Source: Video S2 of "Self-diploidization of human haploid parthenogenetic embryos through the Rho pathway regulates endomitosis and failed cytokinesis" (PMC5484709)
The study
The authors artificially activate human oocytes matured in vitro (calcium ionophore A23187, then puromycin or 6-DMAP) to make parthenogenetic embryos without sperm. Haploid parthenotes are those that extruded a second polar body and have one pronucleus. Their early development is followed by time-lapse and compared with that of normally fertilized embryos.

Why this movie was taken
It is one of five example recordings, each illustrating one kind of behaviour scored during the initial cell cycles of haploid parthenotes. It shows one embryo in one well (label "Well 12") of an Embryoscope incubator at 37.5 °C. Embryos were loaded at the pronuclear stage. The image is greyscale and no fluorescent marker is described for these recordings. There is a single panel. Images were recorded every 10 min; the printed clock runs from 20.9 h to 41.5 h, with its zero point not stated. Some movie frames are repeats. No scale bar is seen in the frames supplied.

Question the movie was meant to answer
How do the shape of the cell and its visible nucleus change over this period, and does the cell divide, and in what way?

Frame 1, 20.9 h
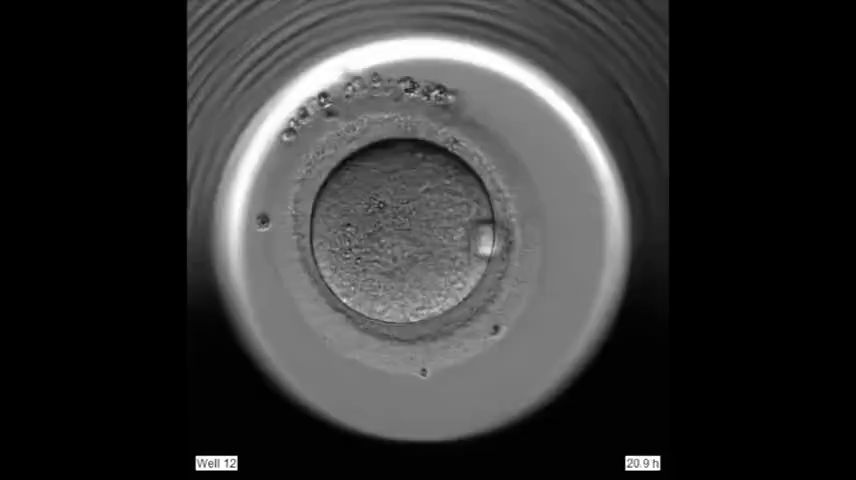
This is a human egg started into development without sperm. A mature oocyte waits in metaphase II, held there by high CDK1-cyclin B activity. Normally the sperm's calcium oscillations release it. Here the ionophore supplied a calcium rise, and puromycin or 6-DMAP then blocked protein synthesis or kinase activity to keep CDK1 low. By the study's definition, a haploid parthenote has expelled half its maternal chromatids in a second polar body and packed the rest into one pronucleus. It lacks the paternal genome and also the centrioles that human sperm normally bring. The recording therefore tests how far maternal cytoplasm alone can control the cortex, break down the pronucleus, build a spindle and place a cleavage furrow.

At 20.9 h the cell is one undivided sphere with a smooth outline and no furrow or bulge, so its cortical tension is probably even all round. The zona pellucida surrounds it, with a perivitelline gap widest on one side and remnants, probably of cumulus cells, outside. A strongly refractile patch, roughly a tenth of the cell's diameter across, lies at the cell margin where the gap is narrow. It is probably a polar body pressed between cell and zona, although no chromatin can be seen and a surface fold or fragment could look the same. Organelles make the cytoplasm granular, with coarser clusters in the half away from that patch. I cannot trace a pronuclear envelope. The embryo was loaded at the pronuclear stage, so the pronucleus may lie outside the focal plane; this frame alone cannot establish the nuclear state.

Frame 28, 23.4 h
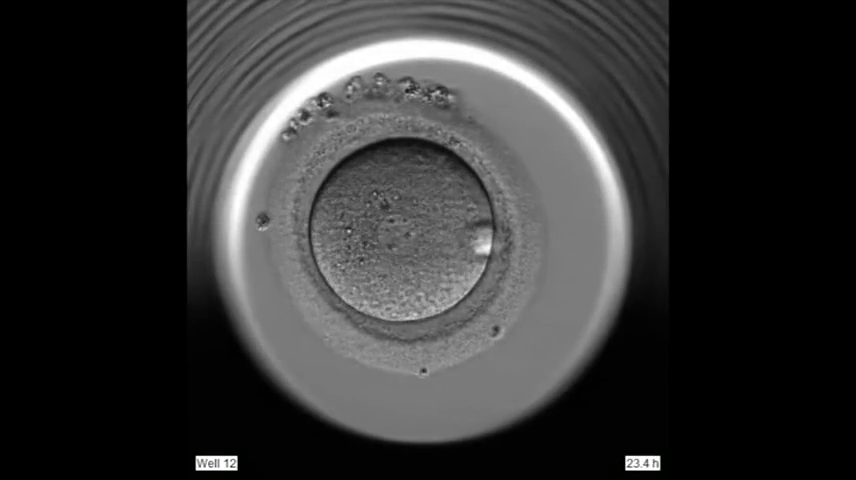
The parthenote is probably still in its first interphase, with the pronuclear envelope intact and CDK1 activity too low for mitosis. A smooth, roughly round patch with several small dark bodies has become recognisable near the cell centre, faintly from about 21.3 h and clearly from about 22 h. It spans a little over a fifth of the cell's diameter. It is most likely the single pronucleus, because its envelope excludes granular organelles and the bodies resemble nucleolar precursor bodies. The nucleus need not have just formed; sharper image detail or a small focal shift could explain its appearance.

The precursor bodies look scattered, not lined up. Coarse granules or vesicles remain mainly on one side of the pronucleus, so the cytoplasm shows no wholesale rearrangement. The cortex also stays round and smooth, with no furrow or bulge over 2.5 h. DNA replication may be under way or finished, but this unlabelled movie cannot show it.

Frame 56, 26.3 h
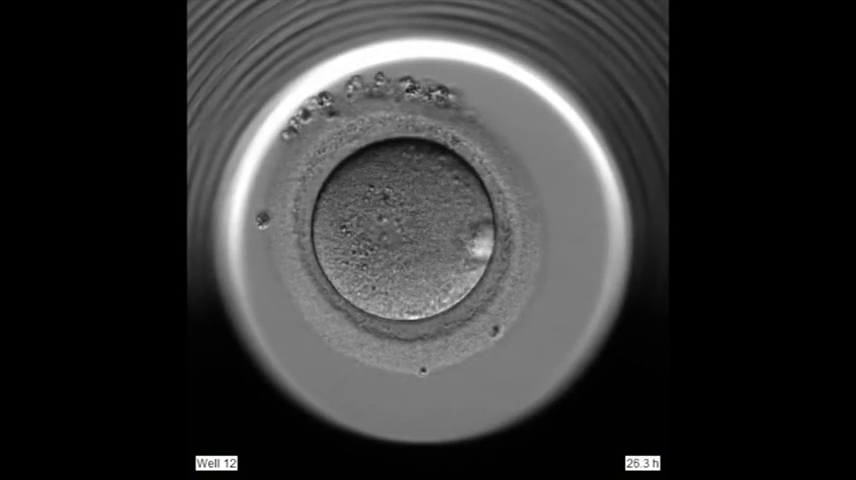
The parthenote is still most likely in interphase. Its pronucleus remains recognisable as the smooth, granule-poor patch near the cell centre, so nuclear envelope breakdown is not evident, and the cortex stays round without a furrow.

The pronucleus is not fixed in place. After about 25 h it appears to drift by roughly a tenth of the cell's diameter toward the coarse granules, and at 26.3 h it lies nestled against them. Microtubules and motors, or actin-driven cytoplasmic flow, could move it, though rotation of the cell contents or a focal change might contribute.

The precursor bodies change arrangement repeatedly without settling into a row, suggesting movement within the nucleus or rotation of it. Fewer are distinct at 26.3 h, with two showing bright centres. This could mean fusion or the start of nucleolar disassembly before mitosis, but bodies leaving the focal plane explain it equally well.

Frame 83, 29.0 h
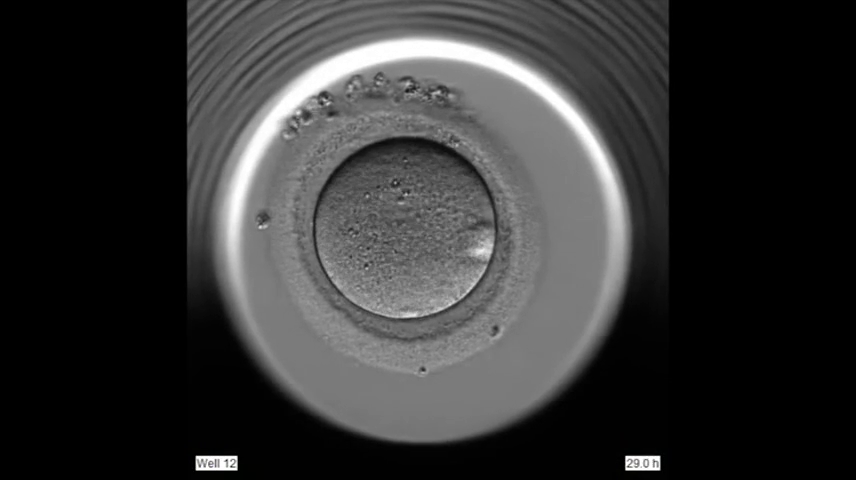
The parthenote may be leaving interphase: its pronucleus was probably intact until about 28.5 h, then became hard to trace. Several nucleolar precursor bodies were still recognisable in the smooth central patch at 28.0-28.5 h, so their apparent loss at 26.3 h was more likely a change of focus or nuclear rotation than the start of disassembly. By 29.0 h they are no longer distinct, and granular cytoplasm covers most of the patch.

Envelope breakdown would do this: rising CDK1-cyclin B activity phosphorylates lamins and pore proteins, nucleoli disassemble, and organelles enter the former nuclear space. The pronucleus could instead have left the focal plane, so later frames must show whether it returns.

The coarse granules that flanked the pronucleus are also more scattered at 29.0 h, as if released from their arrangement around it, perhaps by microtubule reorganisation. The cortex remains round, with no furrow, so any mitotic entry has not yet changed cell shape.

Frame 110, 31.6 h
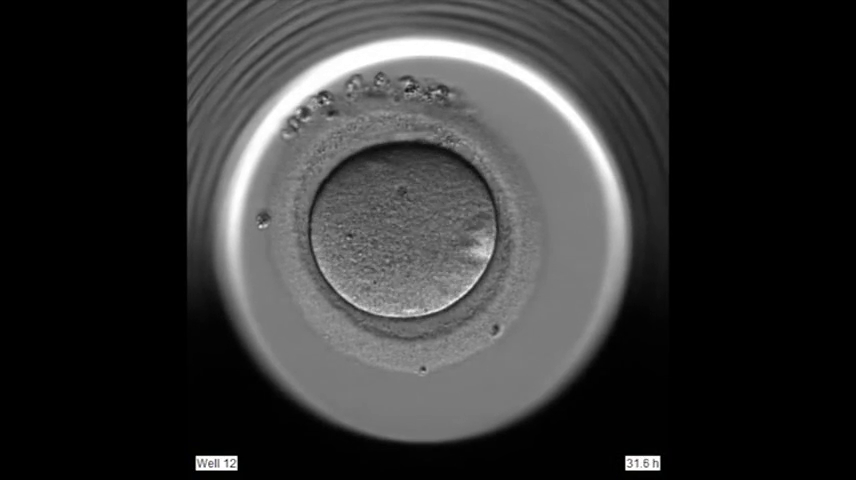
The parthenote has most likely been in its first mitosis since about 29 h, and its cortex is now starting to change shape. The pronucleus and its precursor bodies do not return over 2.5 h, which favours envelope breakdown over the earlier alternative of a focal shift. Coarse granules become fewer and finer, leaving an even cytoplasm, as expected if organelles disperse into the former nuclear space, although some may have left focus.

The cell stays round until about 31.1 h. By 31.6 h it is slightly oval, a few percent wider on one axis and shorter on the other, flattening where the perivitelline gap has widened. Cortical actomyosin tension is probably becoming uneven, perhaps because a spindle entering anaphase activates RhoA at the cortex. In fertilized human zygotes, cleavage typically follows pronuclear breakdown by two to three hours, so the timing fits. No furrow is visible, and neither spindle nor chromosomes can be seen, so the shape change could also be a contraction that does not lead to division.

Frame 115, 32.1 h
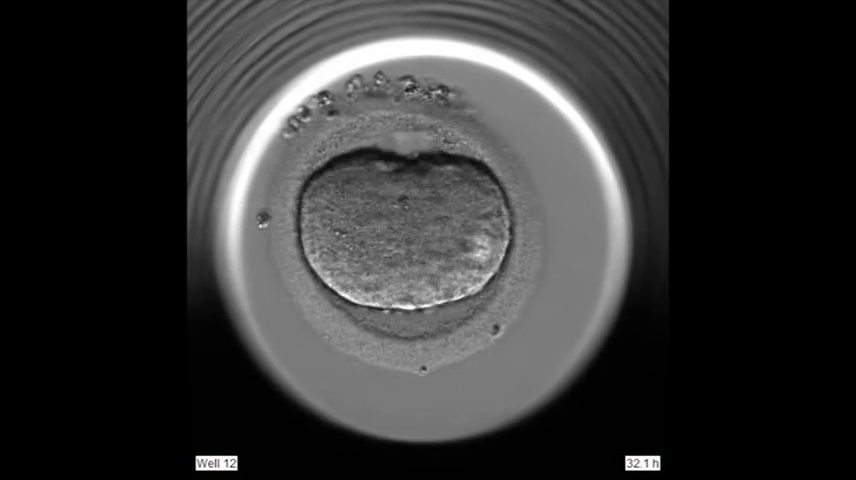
The parthenote is now most likely entering cytokinesis: it elongates, then begins to furrow from one side. Between 31.6 and 32.1 h it lengthens by about an eighth and narrows by roughly half as much. The cortex nearest the cumulus remnants flattens by 32.0 h, then folds into a shallow notch near its midpoint by 32.1 h. The opposite cortex flattens without a comparable notch. Much of the cell margin also turns finely scalloped at 32.0-32.1 h, so the surface ruffles outside the furrow too, probably because cortical actomyosin is contracting unevenly.

In other animal cells, the anaphase spindle activates RhoA through centralspindlin and Ect2, and the resulting actomyosin band contracts between the separating chromosomes. A band here would squeeze the cell's waist and push cytoplasm toward both ends, consistent with granules becoming slightly streaked along the long axis. The one-sided start could reflect a spindle closer to that cortex or an opposite furrow out of focus. It is not abnormal in itself: in the study's example of a normally cleaving parthenote, the notch also shows first on one side.

The midpoint position favours a roughly equal split, if the furrow completes. It could still regress, and chromosome separation remains unseen.

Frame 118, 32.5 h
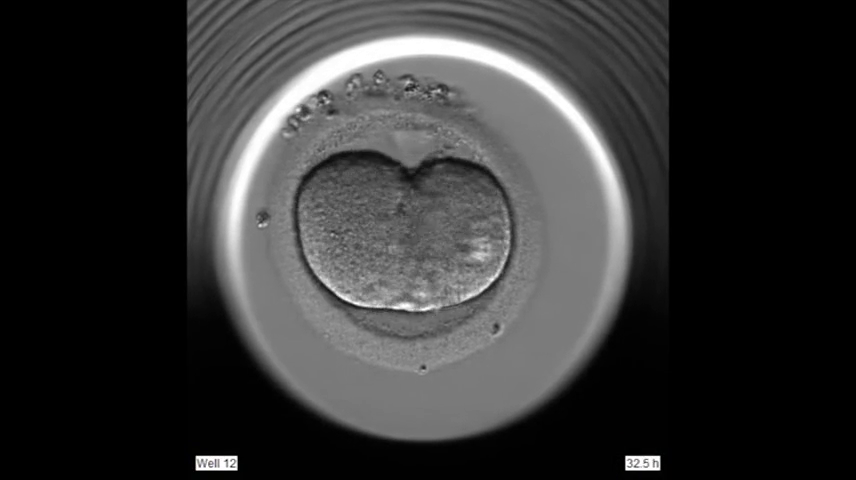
The parthenote is driving its cleavage furrow inward, as expected if an actomyosin ring is constricting across the cell's waist. The notch deepens steadily between 32.1 and 32.5 h into a sharp V, reaching roughly a tenth of the cell's width along the division plane. A dark granule cluster lying beneath it is pushed inward by about 5% of the cell's original diameter, so the ingressing cortex displaces the cytoplasm under it. The shoulders beside the notch round into two lobes, while the cell lengthens by only a few percent. Contraction is therefore now concentrated at the furrow rather than reshaping the whole cell.

The opposite cortex stays flat. An off-centre spindle could signal more strongly to the nearer cortex, but normally cleaving parthenotes can also furrow first on one side, so this alone does not predict failure. A faint line and a change in granule texture extend below the notch, possibly the furrow seen above or below focus.

The lobe holding most of the coarse granules looks slightly larger, taking a little over half of the length, so the split may be mildly unequal. The lobes remain broadly joined, with no daughter nuclei visible, so completion is not assured.

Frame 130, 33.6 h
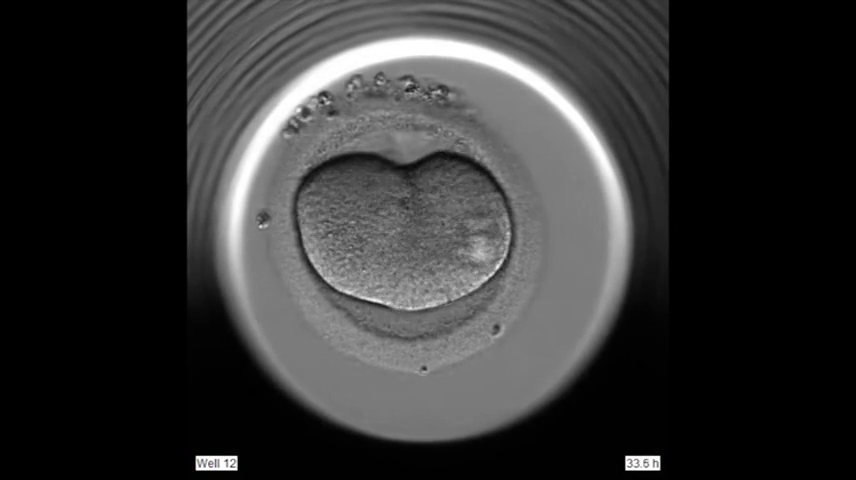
The parthenote is stalling in cytokinesis, and its furrow is regressing. Ingression first continues: the sharp V deepens by about half after 32.5 h, reaching roughly 15% of the cell's width at about 33.0 h. From 33.2 h it shallows steadily, and by 33.6 h it has lost half its depth and opened into a broad dent. The actomyosin band has therefore probably lost net inward pull, so cortical tension and cytoplasmic pressure push the membrane back out. Weak or short-lived RhoA activation, or an abnormal spindle midzone, could cause this, but neither is visible.

The opposite cortex never furrows. From about 32.6 h, it bulges outward directly across from the notch as a pale, organelle-poor swelling, peaks with the notch near 33.0 h and subsides as the notch opens. Cytoplasm displaced by the one-sided contraction probably pushes against a less contractile surface and then flows back. In the study's normally cleaving parthenote, the furrow crosses the whole cell about half an hour after its notch appears, so failure to engage the far side within an hour, not the one-sided start, marks this division as abnormal. The cell's length barely changes, so it has not relaxed to a sphere.

Rotation of the furrow out of focus could mimic some of the shallowing, and contraction may resume. No daughter nuclei are recognisable, so chromosome separation remains unknown.

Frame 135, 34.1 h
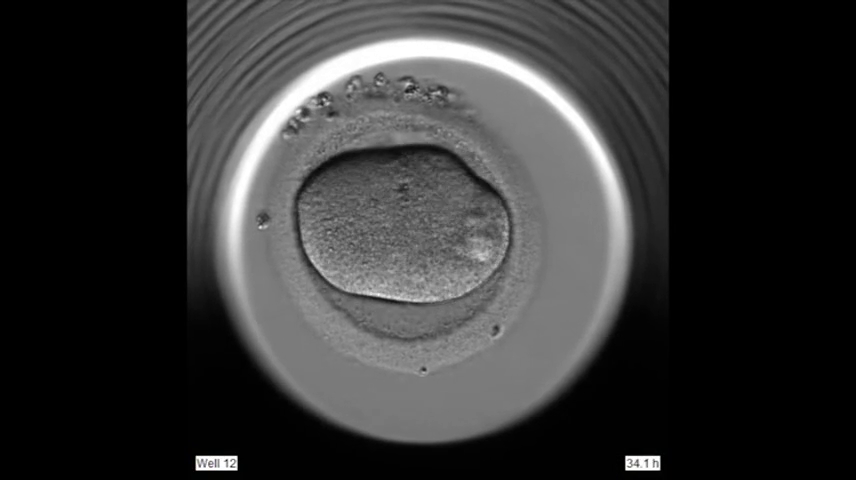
The parthenote has lost its first furrow and is contracting its cortex at a new site, so this cytokinesis attempt has failed, at least in this plane. The notch shallows steadily to a faint dip by 34.0 h and is nearly flat by 34.1 h. The bulge opposite it flattens too, as expected if displaced cytoplasm flows back, while the cell stays oval.

As the notch fades, the cortex on the outer shoulder of the smaller lobe flattens by 34.0 h and dents inward by 34.1 h. The old furrow did not slide there: it opened in place. The dark granule cluster beneath it does not move sideways but follows the recoiling cortex outward by about 7% of the cell's original diameter, undoing most of its earlier inward push. This argues against simple rotation of the cell and for real elastic or pressure-driven recoil. The cluster was already present before furrowing, so it is not furrow residue; it is probably a long-lived organelle or vesicle group.

Actomyosin is therefore probably still active but poorly anchored to one division plane, perhaps because an abnormal spindle or asters give weak or conflicting RhoA cues. The dent could be a brief cortical ripple or a new furrow. No nucleus is recognisable.

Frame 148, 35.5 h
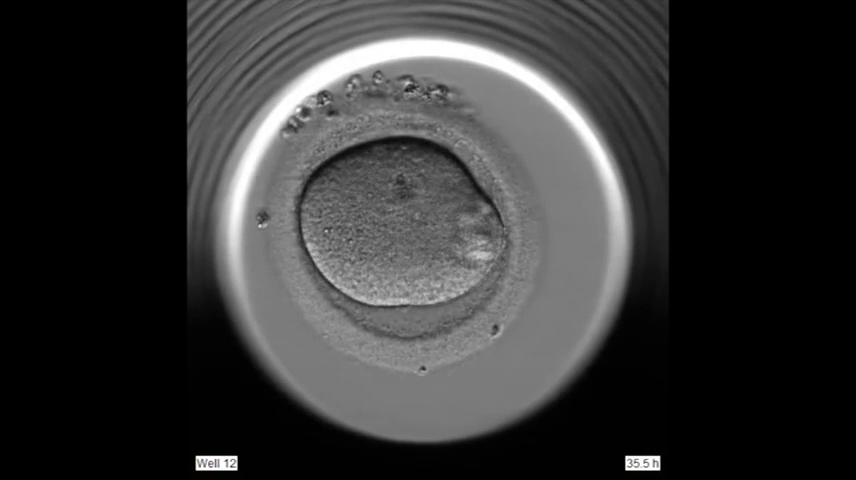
The parthenote's second furrowing attempt also stalls and regresses, and the cell relaxes toward a rounder, still undivided form. The shoulder dent sharpens from 34.1 h to about 34.4-34.6 h, reaching only 2-3% of the cell's diameter, so it was more than a passing ripple but far shallower than the first furrow. It has lost about half its depth by 35.0 h, and by 35.5 h little more than a flattened flank remains. Meanwhile the cortex at the first furrow domes outward again, and the cell shortens by about 3% and widens across by about 7%, as if tension were evening out. Opposite the old furrow the cortex dimples very slightly around 34.9-35.4 h and then smooths, perhaps a third, still weaker contraction.

Shallow, short-lived ingressions at different sites suggest that actomyosin still contracts but lacks a sustained, positioned RhoA cue. In frog and starfish embryos, Rho activity and actin travel as cortical waves that the spindle normally focuses at the equator (PMC9206115). Something similar might act here, or contractility may simply be fading as the cell leaves mitosis.

The end beyond the dent remains tapered, so rounding is incomplete. The dark granule cluster stays beneath the old furrow. No nucleus is recognisable, so whether chromosomes separated remains unknown.

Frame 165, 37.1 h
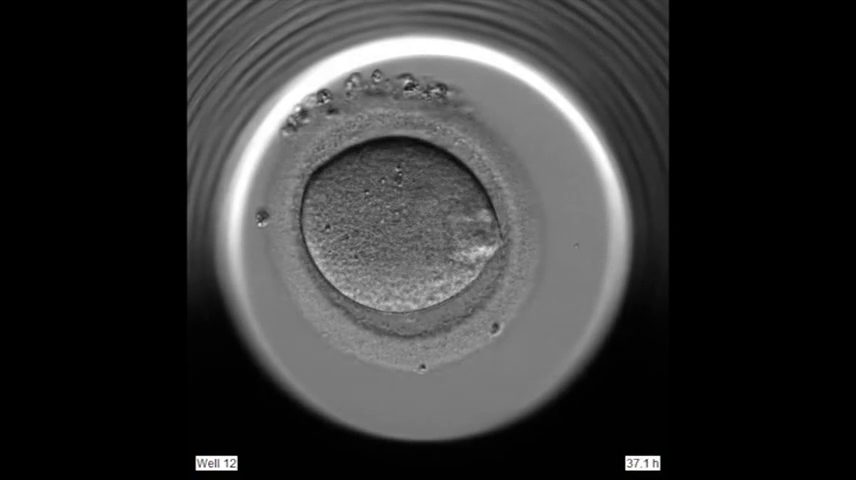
The parthenote has abandoned its second furrow and rounded up without dividing, probably because mitotic exit lowers RhoA activity and lets cortical tension even out. The flat cortex opposite the first furrow bows outward by about 36.0 h, and the second-furrow flank fills out by 36.3 h. The cell becomes a few percent shorter along its old long axis and a few percent wider across it, and no notch reforms.

Relaxation is not uniform. The end beyond the old dent narrows to a small point near the zona. Bright streaks converge on it; they continue the refractile patch that has lain at this side since 20.9 h and kept its place while the margin moved past it. They are therefore probably a body or surface fold overlying the cell, not cytoplasmic flow. The membrane may be tethered there, or the cortex may still pull locally. A mild corner also develops at the opposite end, where the adjoining cortex flattens.

A blurred patch, smaller than the earlier pronucleus, appears beside the granule cluster from about 35.5 h. It drifts by less than a tenth of the cell's diameter toward the pointed end, without nearing the cell centre, is clearest at 36.2-36.4 h, then fades. It could be a re-forming nucleus or vesicle out of focus, but no envelope or precursor bodies identify it. Distinct granules become slightly more numerous, perhaps as organelles regroup after mitosis, though focus could contribute.

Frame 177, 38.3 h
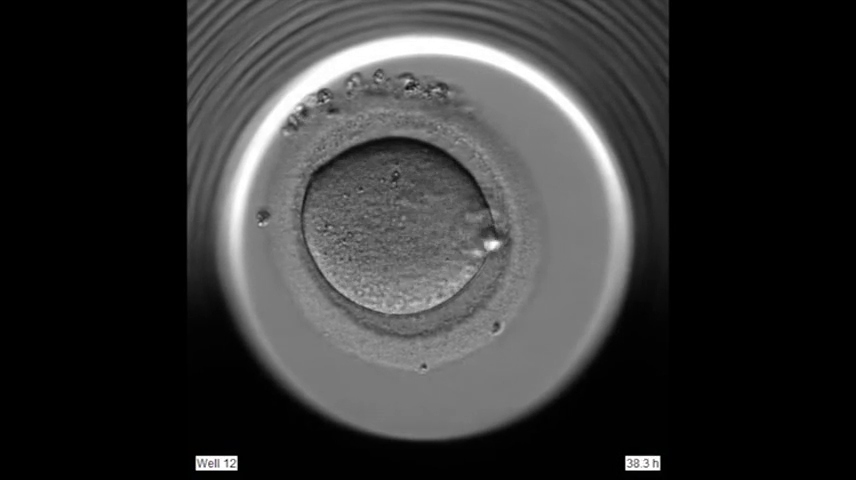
The parthenote stays undivided, and most of its remaining shape change is now at the pointed end, where the cortex is probably detaching from the zona or from a body wedged against it. The bright streak behind the point shortens and thickens gradually until about 38.1 h. By 38.3 h it is a compact, strongly refractile body at the cell edge, and the cell margin beside it has pulled back by a few percent of the cell's diameter, leaving a rounder outline.

Because this refractile material has lain at the same place since the first frame, a polar body wedged there and now being uncovered is the likeliest reading. Release of a membrane tether, or local actomyosin squeezing out a bleb or small fragment, remains possible.

The corner at the opposite end persists, so cortical tension is still uneven. Coarse granules remain mostly in that half and change little in number, so organelle regrouping is slow at most. No nucleus is recognisable and no furrow returns.

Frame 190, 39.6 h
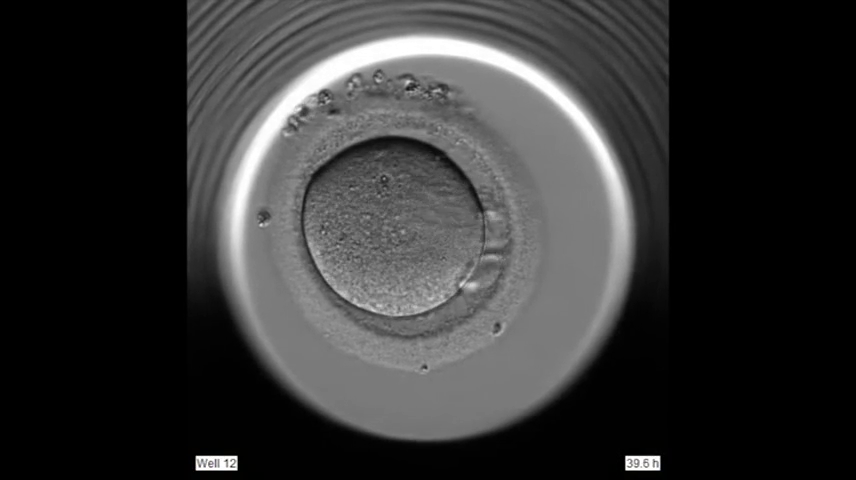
The parthenote withdraws its cortex from the zona at the formerly pointed end and becomes nearly spherical without dividing. That margin retreats by about 5% of the cell's diameter, mostly by 39.0 h, while the width across changes little. This fits release of an attachment followed by even cortical tension rounding the cell. The granule cluster beneath the old furrow shifts several percent the same way, so cytoplasm is probably carried along.

The retreat exposes pale, rounded profiles with refractile edges in the perivitelline space. They emerge where the refractile patch has lain since 20.9 h, which favours a polar body or its fragments previously pressed against the cell over pieces newly shed from it. The bright spot moves along the margin as they appear, so it is probably a changing contact or edge between these bodies and the cell. I cannot see chromatin, so their identity is not proven. They are too small to count as a daughter blastomere.

The opposite corner persists. Coarse granules occupy the half nearer it, but no nucleus is recognisable, so nuclear reassembly after the failed cytokinesis remains unproven.

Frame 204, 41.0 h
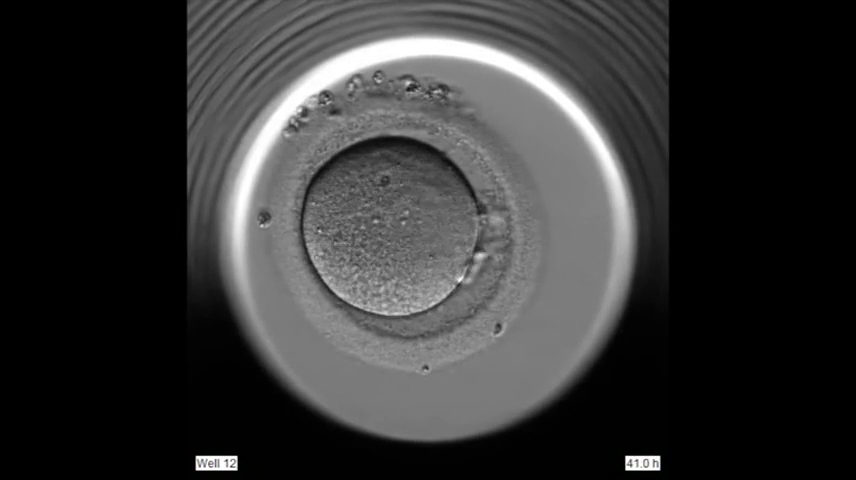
The parthenote completes its return to a sphere, still as one cell, which suggests that no part of its cortex is now contracting strongly or tethered. The corner that had persisted since before 37 h softens from roughly 40.3 h and is nearly gone by 41.0 h. The margin beside the perivitelline bodies retreats by another 1-2% of the cell's diameter, leaving length and width nearly equal. This fits low, even actomyosin tension after mitotic exit, although the movie cannot measure RhoA or CDK1.

The perivitelline bodies change outline and contact with the cell but do not grow, so they remain polar bodies or small fragments. The granule cluster under the old furrow now looks like one rounded body, perhaps a vesicle, though focus may contribute.

Coarse granules stay in one half, and a few refractile spots appear near the centre. No envelope or precursor bodies surround them, so neither a re-formed nucleus nor its number can be established. No new furrow starts.

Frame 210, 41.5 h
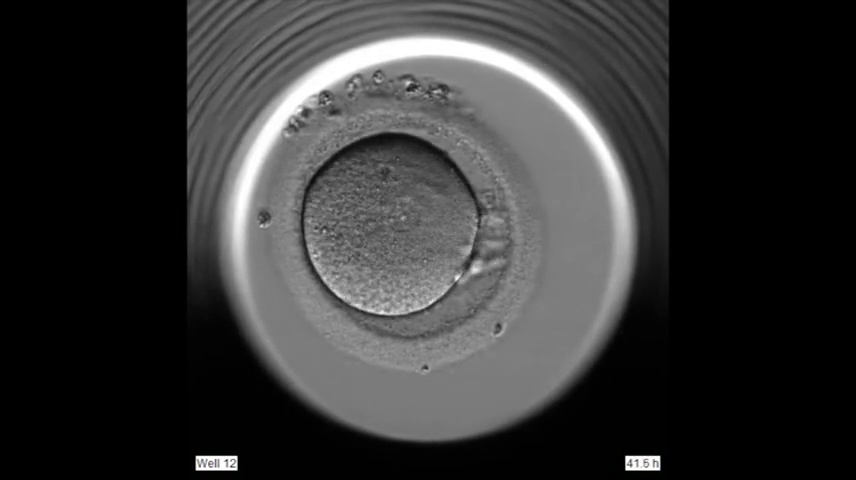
The parthenote ends the recording as one undivided cell, with its cortex at rest apart from the side facing the perivitelline bodies. Its outline stays nearly circular, with slight flattening on that side, and no furrow starts.

The bodies change shape between successive images, from rounded profiles at 41.1 h to pale bands spanning the gap to the zona by 41.5 h. Such changeable outlines do not argue against a polar body: in fertilized human zygotes, second polar bodies often crawl like amoebae, ruffle or fragment (PMC11989818). Membrane strands left when the cortex withdrew could contribute. A pale patch just inside the cell margin at 41.5 h is probably one of these bodies overlapping the cell, though a small surface bleb is possible.

The refractile spots near the centre shift and fade without an envelope or precursor bodies, so no nucleus can be identified. Overall, pronuclear loss was followed by two abortive furrows and no division. If the chromosomes had replicated and separated, both haploid sets would now share one cytoplasm, making the cell diploid, but this movie cannot show that.

